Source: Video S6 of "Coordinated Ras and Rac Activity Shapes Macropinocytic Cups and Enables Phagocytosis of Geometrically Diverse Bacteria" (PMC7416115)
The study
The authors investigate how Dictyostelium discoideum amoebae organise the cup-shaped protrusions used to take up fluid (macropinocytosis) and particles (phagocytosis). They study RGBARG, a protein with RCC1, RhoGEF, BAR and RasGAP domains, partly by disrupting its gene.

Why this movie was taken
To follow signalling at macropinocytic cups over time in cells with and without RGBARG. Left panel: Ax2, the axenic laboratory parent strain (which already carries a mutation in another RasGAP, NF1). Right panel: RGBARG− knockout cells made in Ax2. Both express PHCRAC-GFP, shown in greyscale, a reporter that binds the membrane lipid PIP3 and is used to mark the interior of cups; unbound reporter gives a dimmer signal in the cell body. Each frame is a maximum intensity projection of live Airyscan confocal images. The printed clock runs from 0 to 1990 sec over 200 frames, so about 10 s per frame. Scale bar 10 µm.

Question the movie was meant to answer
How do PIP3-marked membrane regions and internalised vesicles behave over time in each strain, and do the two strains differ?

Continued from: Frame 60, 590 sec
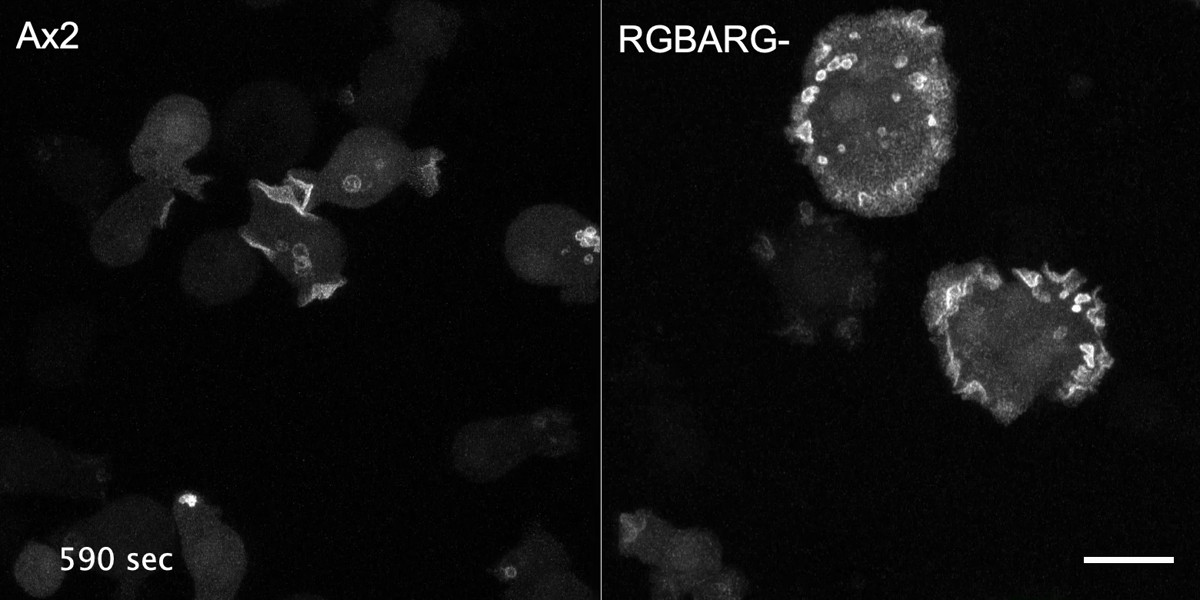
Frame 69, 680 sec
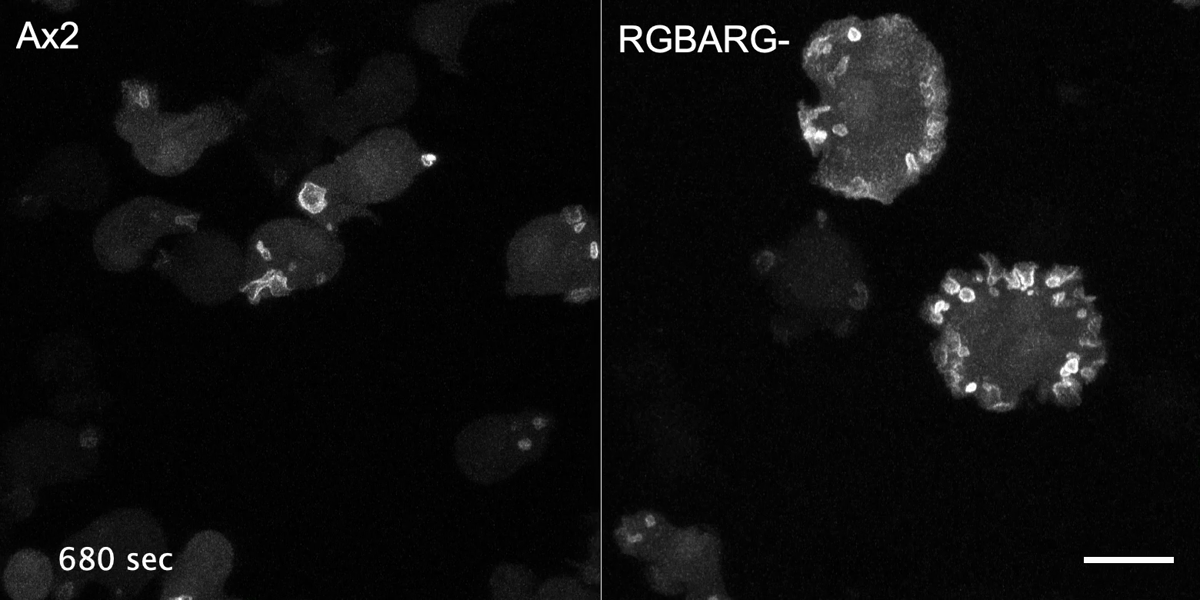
The round knockout now breaks its long PIP3 folds into many small, separate cups. The continuous flank of 590–620 sec divides by 640, and by 680 ruffles and rings about 1–2 µm across surround the cell. Without RGBARG, one extended domain probably closes at many points rather than being gathered into one large cup. The upper knockout clears its interior rings by 680, as expected of sealed vesicles, but its bright lower fold (620–650) fades without leaving a comparable ring, so some of its PIP3 zone probably aborts.

In Ax2, the central cell's lower sheet becomes one small ring by 640 as that protrusion retracts. The cell above clears its internal ring by 620 and condenses its far ruffle into a bright spot by 680. At its near end, its sheet separates from the central cell's and forms an angular ring, about 4 µm across by 640 and nearer 3 µm by 680, still bright and possibly still open.

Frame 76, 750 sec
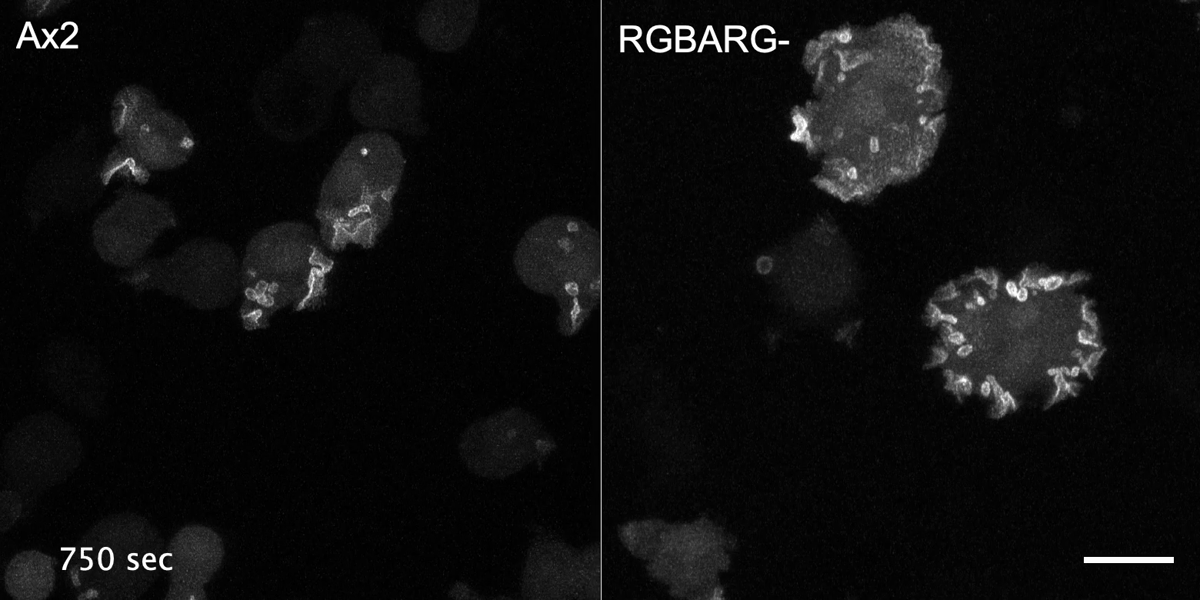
Ax2 completes a large cup here: the angular ring I thought might still be open at 680 sec was probably closing or already sealed. It rounds up at 700 with a smaller ring attached, lies inside the cell and dims by 720, and is gone by 750, so most PIP3 is lost within about 30-40 sec. The same cell opens a broad ruffle beside it from 700, before the old ring clears. Its far bright spot is drawn inward as that end retracts but stays bright, so clearance differs between structures in one cell. The central cell resolves its lower sheet into clustered rings by 720-730 while a new sheet grows along its flank.

The upper knockout gathers its right-hand band into bright rings about 1-2 µm across by 690-700, several of which move inward and fade by 750, while folds rebuild on the opposite side. The round knockout loses some small rings but keeps ruffling around its margin. The lower-left knockout loses its distinct domains, so even without RGBARG a cell can fall quiet.

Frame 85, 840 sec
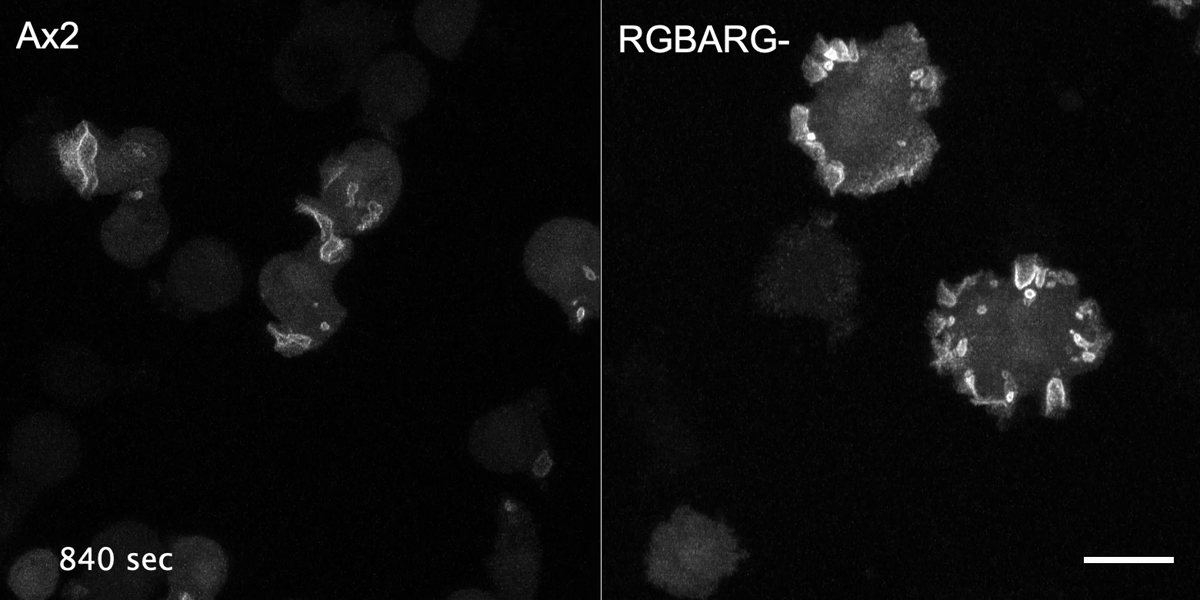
The upper-left Ax2 cell completes two cups in parallel and switches to a third. Its ruffles at opposite ends become rings about 3–4 µm long by 780 sec. A new PIP3 strip appears between them at 800, the upper ring resolves into two by 810, and all have faded to faint remnants by 840. By then the new domain is a sheet about 8 µm long and the cell has extended toward it, so dominance has probably passed to one patch. In the central cell, clustered rings shrink to specks by 800 while its flank sheet spreads and then narrows. The cell above finally loses its persistent bright spot.

The knockouts resolve more discretely than before. The upper cell's textured band gives way to separate clusters. The round cell makes a U-shaped cup about 4 µm long that stays apparently open from 800 to 840, and a second opposite it by 840, so larger cups can form without RGBARG, alongside many others. The dim neighbour's ring vanishes within about 20 sec, consistent with intact clearance. The lower-left cell draws in its arm, bulges into several PIP3-poor lobes at about 770–820 and rounds off toward 840. The lobes may be blebs, which need no PIP3 domain, and its loss of arms again goes with loss of domains.

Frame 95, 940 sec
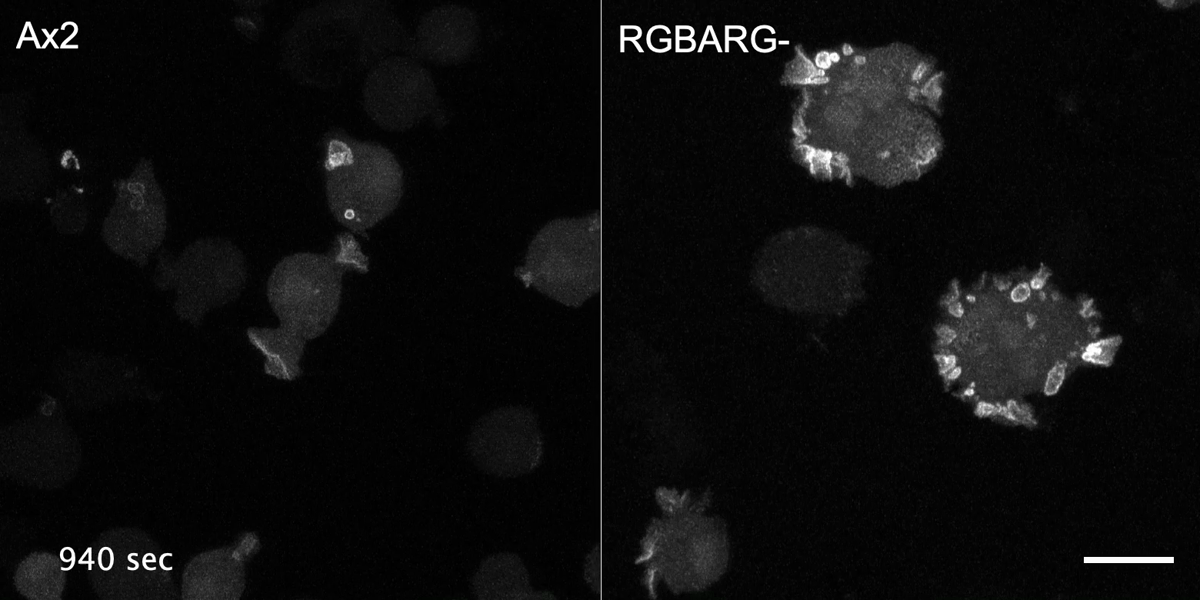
The round knockout appears to close two large cups. One U-shaped domain becomes an elongated ring about 3–4 µm long by 860–870 sec, stays bright at the margin to about 920, and is dimming by 940. The opposite one becomes a rounder ring by 900 and lies inside the margin by 940. RGBARG is therefore not essential for resolving larger cups. Many other domains persist, including a new fan-shaped protrusion. The upper knockout lines up small rings behind its upper margin by 890–920, while the quiet lower-left knockout abruptly regains PIP3 ruffles by 940.

In Ax2, the central cell seals a cup at its upper end: that ring moves inward by 910 and is gone by 940. Fresh PIP3 sheets extend from both ends by then. The cell above condenses its lower folds into a small ring and its upper sheet into a cup.

The upper-left Ax2 cell loses its cytoplasmic PHCRAC-GFP between 910 and 930 while bright membrane fragments remain. It has probably ruptured, so this is not normal clearance. The intact cell beside it shows the contrast, dimming a ring about 2.5 µm long from 930 to 940.

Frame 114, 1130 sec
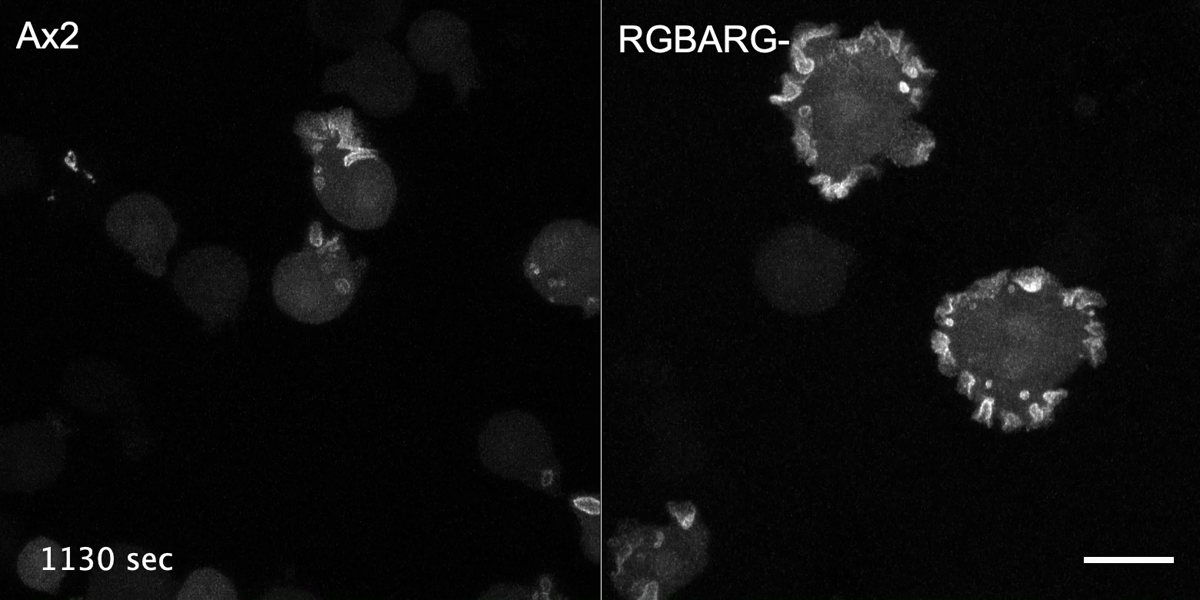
The round knockout completes its large cups. The elongated ring dims by half once it leaves the margin at about 940 sec and is only a faint, collapsed trace by 970, and the rounder ring opposite fades over the same period. Its fan-shaped protrusion condenses into a bright ring about 3 µm long by 1000, moves inward and flattens by 1040, and is a faint streak at 1070. Without RGBARG, large vesicles can therefore seal and lose PIP3 within roughly a minute, much as in Ax2. The difference is in the surroundings: small cups and ruffles persist around most of the margin, and the upper knockout rebuilds its ruffles almost all round by 1130. The dim neighbour's faint rings of 1070 are gone by 1130.

Ax2 cells instead re-use a limited sector. The central cell loses its lower domain by 970 as that protrusion retracts, then raises folds mainly along the opposite side, which become rings by 1100. The cell above clears internal rings between 1000 and 1040 while its far end rebuilds a broad ruffle, perhaps because polarity there persists.

The ruptured cell's fragments stay bright, while its intact neighbour's ring has gone by 960. PIP3 removal may need an intact cell, although reporter trapped in debris could look the same.

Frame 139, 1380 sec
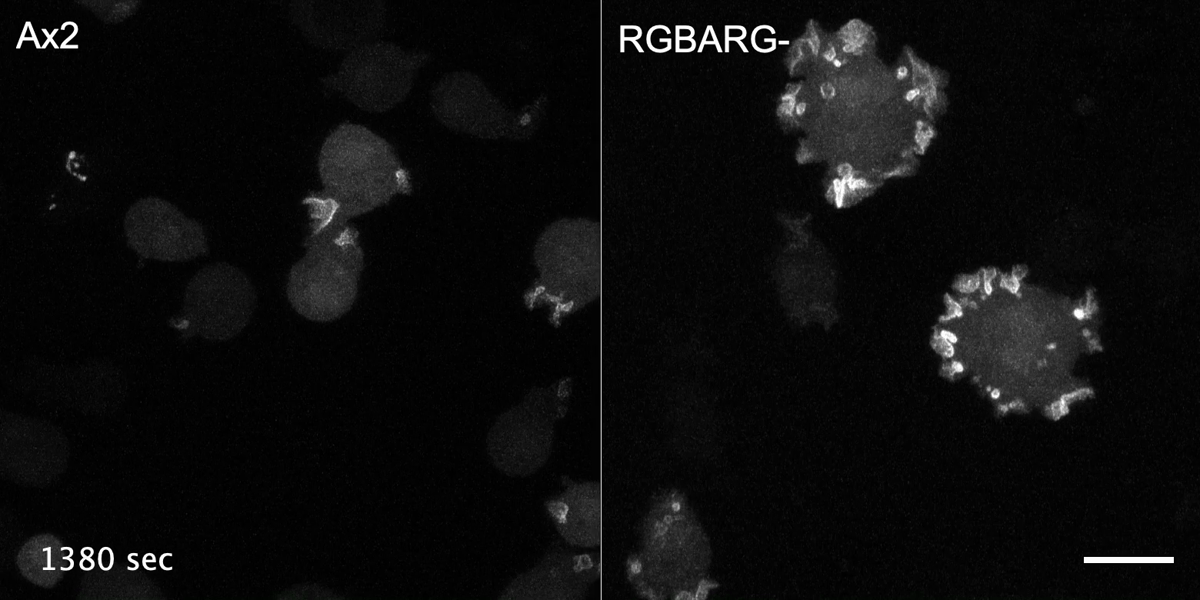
The upper knockout shows most clearly that a PIP3 domain can shed small vesicles without ending. Beside its lower ruffle, two compact structures about 1–1.5 µm across are bright at 1210 sec, lie a little deeper at 1260, are dimmer and further in by 1300, and have gone by 1340. They are probably sealed vesicles losing PIP3 to phosphatases. The ruffle that adjoined them persists and is tightly folded by 1380. The round knockout does much the same at many sites, although a bare stretch opens at its upper right. The dim neighbour rests, then elongates with weak domains at both ends, so bipolar organisation is possible without RGBARG.

Ax2 domains more often end. The cell above the central one resolves its far ruffle into rings by 1210, clears them by 1300, and by 1380 carries domains on its side and near the opposite end. Its polarity is therefore less persistent than I suggested at 1130. The left-hand cell of the dim pair opens ruffles, forms a 2 µm ring by 1260, and is quiet again by 1380.

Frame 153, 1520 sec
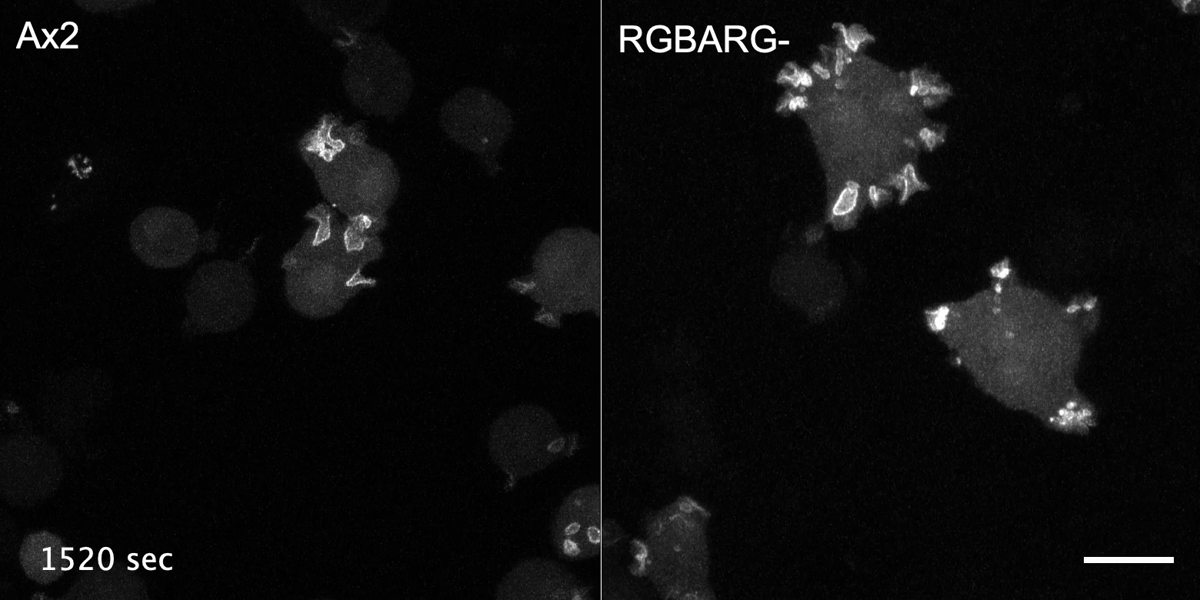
The round knockout consolidates here, so losing RGBARG does not prevent a cell from reducing many PIP3 domains to a few. Its numerous marginal cups condense into bright compact structures by 1430 sec, and many are lost after 1470. By 1520 about four domain clusters remain, mostly at the corners of a now angular cell with bare edges between them. Domain competition, which I suggested at 380 might be weak, may still operate. The corners fit PIP3-driven protrusion, though local adhesion could also hold them out.

The upper knockout bares its lower left flank as its tight lower fold opens to a V by 1470 and becomes a ring about 4 µm long by 1520, probably a large cup closing. Rings beside that fold move inward and fade by 1500, so clearance continues.

In Ax2, the cell above condenses both old domains, loses them by about 1500, and builds a large ruffle elsewhere from 1450–1470. The central cell is nearly PIP3-free at 1430, then raises several cups, again showing whole rounds of activity.

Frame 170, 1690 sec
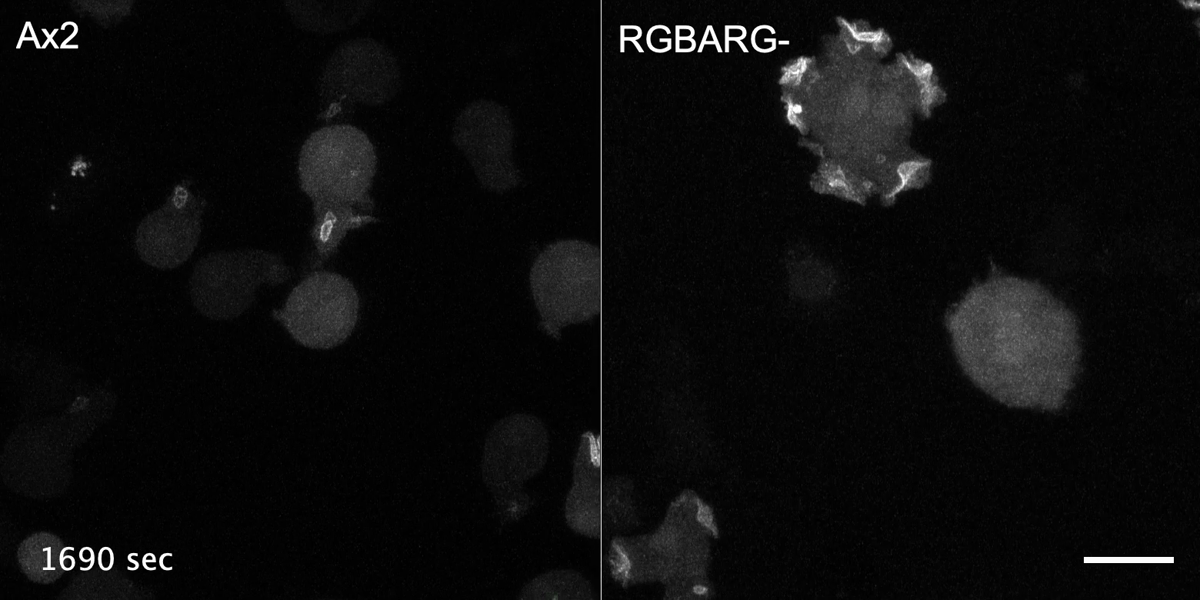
The round knockout shuts down PIP3 signalling completely: its corner clusters fade from 1550 sec, only one or two spots remain at 1630, and none by 1660. The angular cell then draws in most of its corners and rounds up, supporting the idea that these domains held them out. Its cytoplasm looks brighter, probably because PHCRAC-GFP is released from membrane. RGBARG is therefore not needed to switch off Ras/PIP3 globally; stress or preparation for division could be the cause, but neither is shown.

The upper knockout stays active, though its many cups merge or are replaced by about five broad ruffle sectors by 1630. The large ring of 1520 crumples, and a faint trace lies further inside at 1600, so it may have sealed.

The central Ax2 cell also falls silent: its cups become small internal rings by 1660, gone by 1690 as its side protrusion retracts. The cell above clears its far-end vesicles by 1660 but keeps one narrow ring, about 3 µm long, in its remaining protrusion.

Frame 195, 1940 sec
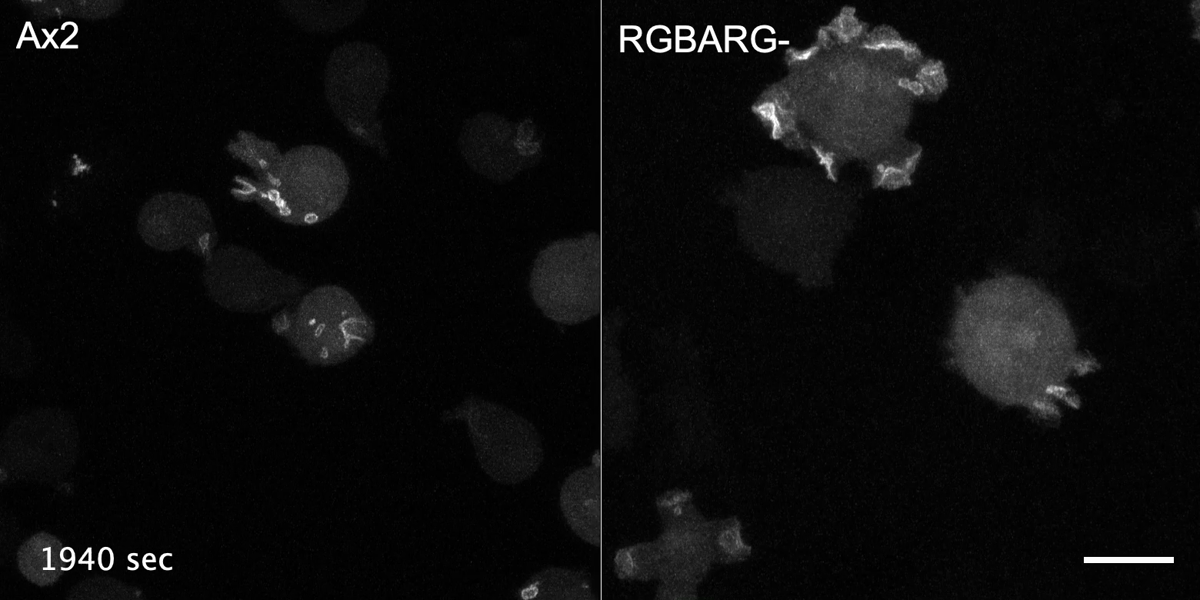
The round knockout restarts PIP3 signalling after its silence, so the shutdown was reversible; with no division seen, preparation for division looks less likely. A small domain flickers at one edge at 1770 sec, then a patch appears at the opposite lower margin by 1820 and grows into a few cups by 1940. Confinement to one sector shows that signalling can restart locally without RGBARG. The upper knockout still maintains ruffles around much of its margin, although it makes several small rings by 1860, and the lower-left knockout keeps a domain at the tip of each visible arm, again linking PIP3 to protrusion.

The central Ax2 cell also reactivates: cups open at one end by 1770, tighten into bright clusters by 1820, move inward and dim by 1900–1940, while new folds open elsewhere. In the cell above, a cluster of small rings is lost between 1820 and 1860, as a sheet on its other side expands, then resolves into separate folds and rings. Ax2 thus again hands activity between sites.

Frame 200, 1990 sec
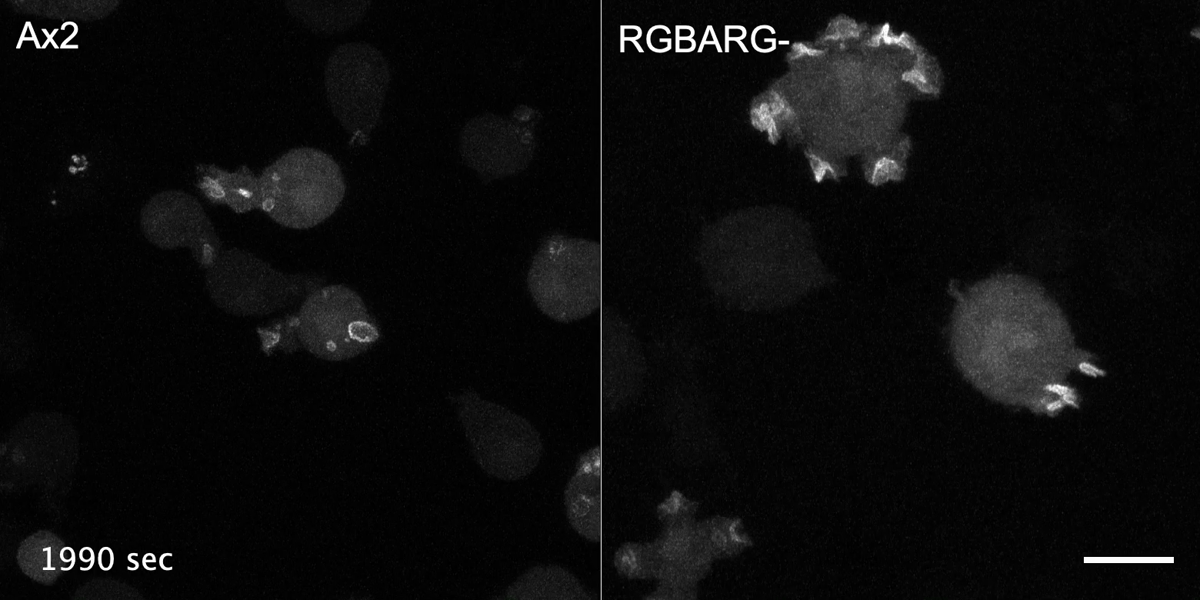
Ax2 gathers open PIP3 folds into discrete cups at both active cells. In the central cell, the folds become an outward-facing U by 1950 sec and a ring about 3 µm long by 1960. It stays bright at the margin to 1990, so it may be sealed but not yet cleared, while older internal rings fade and a ruffle grows at the opposite end. The cell above closes its V-shaped fold into a ring that narrows and moves toward the body. One fork retracts as the other carries a new tip ruffle, again linking PIP3 to protrusion.

The upper knockout tightens one ruffle into a ring about 1 µm across at 1950–1970, yet by 1990 ruffles cover that site and several other sectors. The round knockout remains largely confined to one sector. Both strains therefore make and clear vesicles; the most visible difference is the extensive, persistent domains in some knockouts. RGBARG probably helps limit Ras/PIP3 domains, but so few, variable cells cannot settle this.

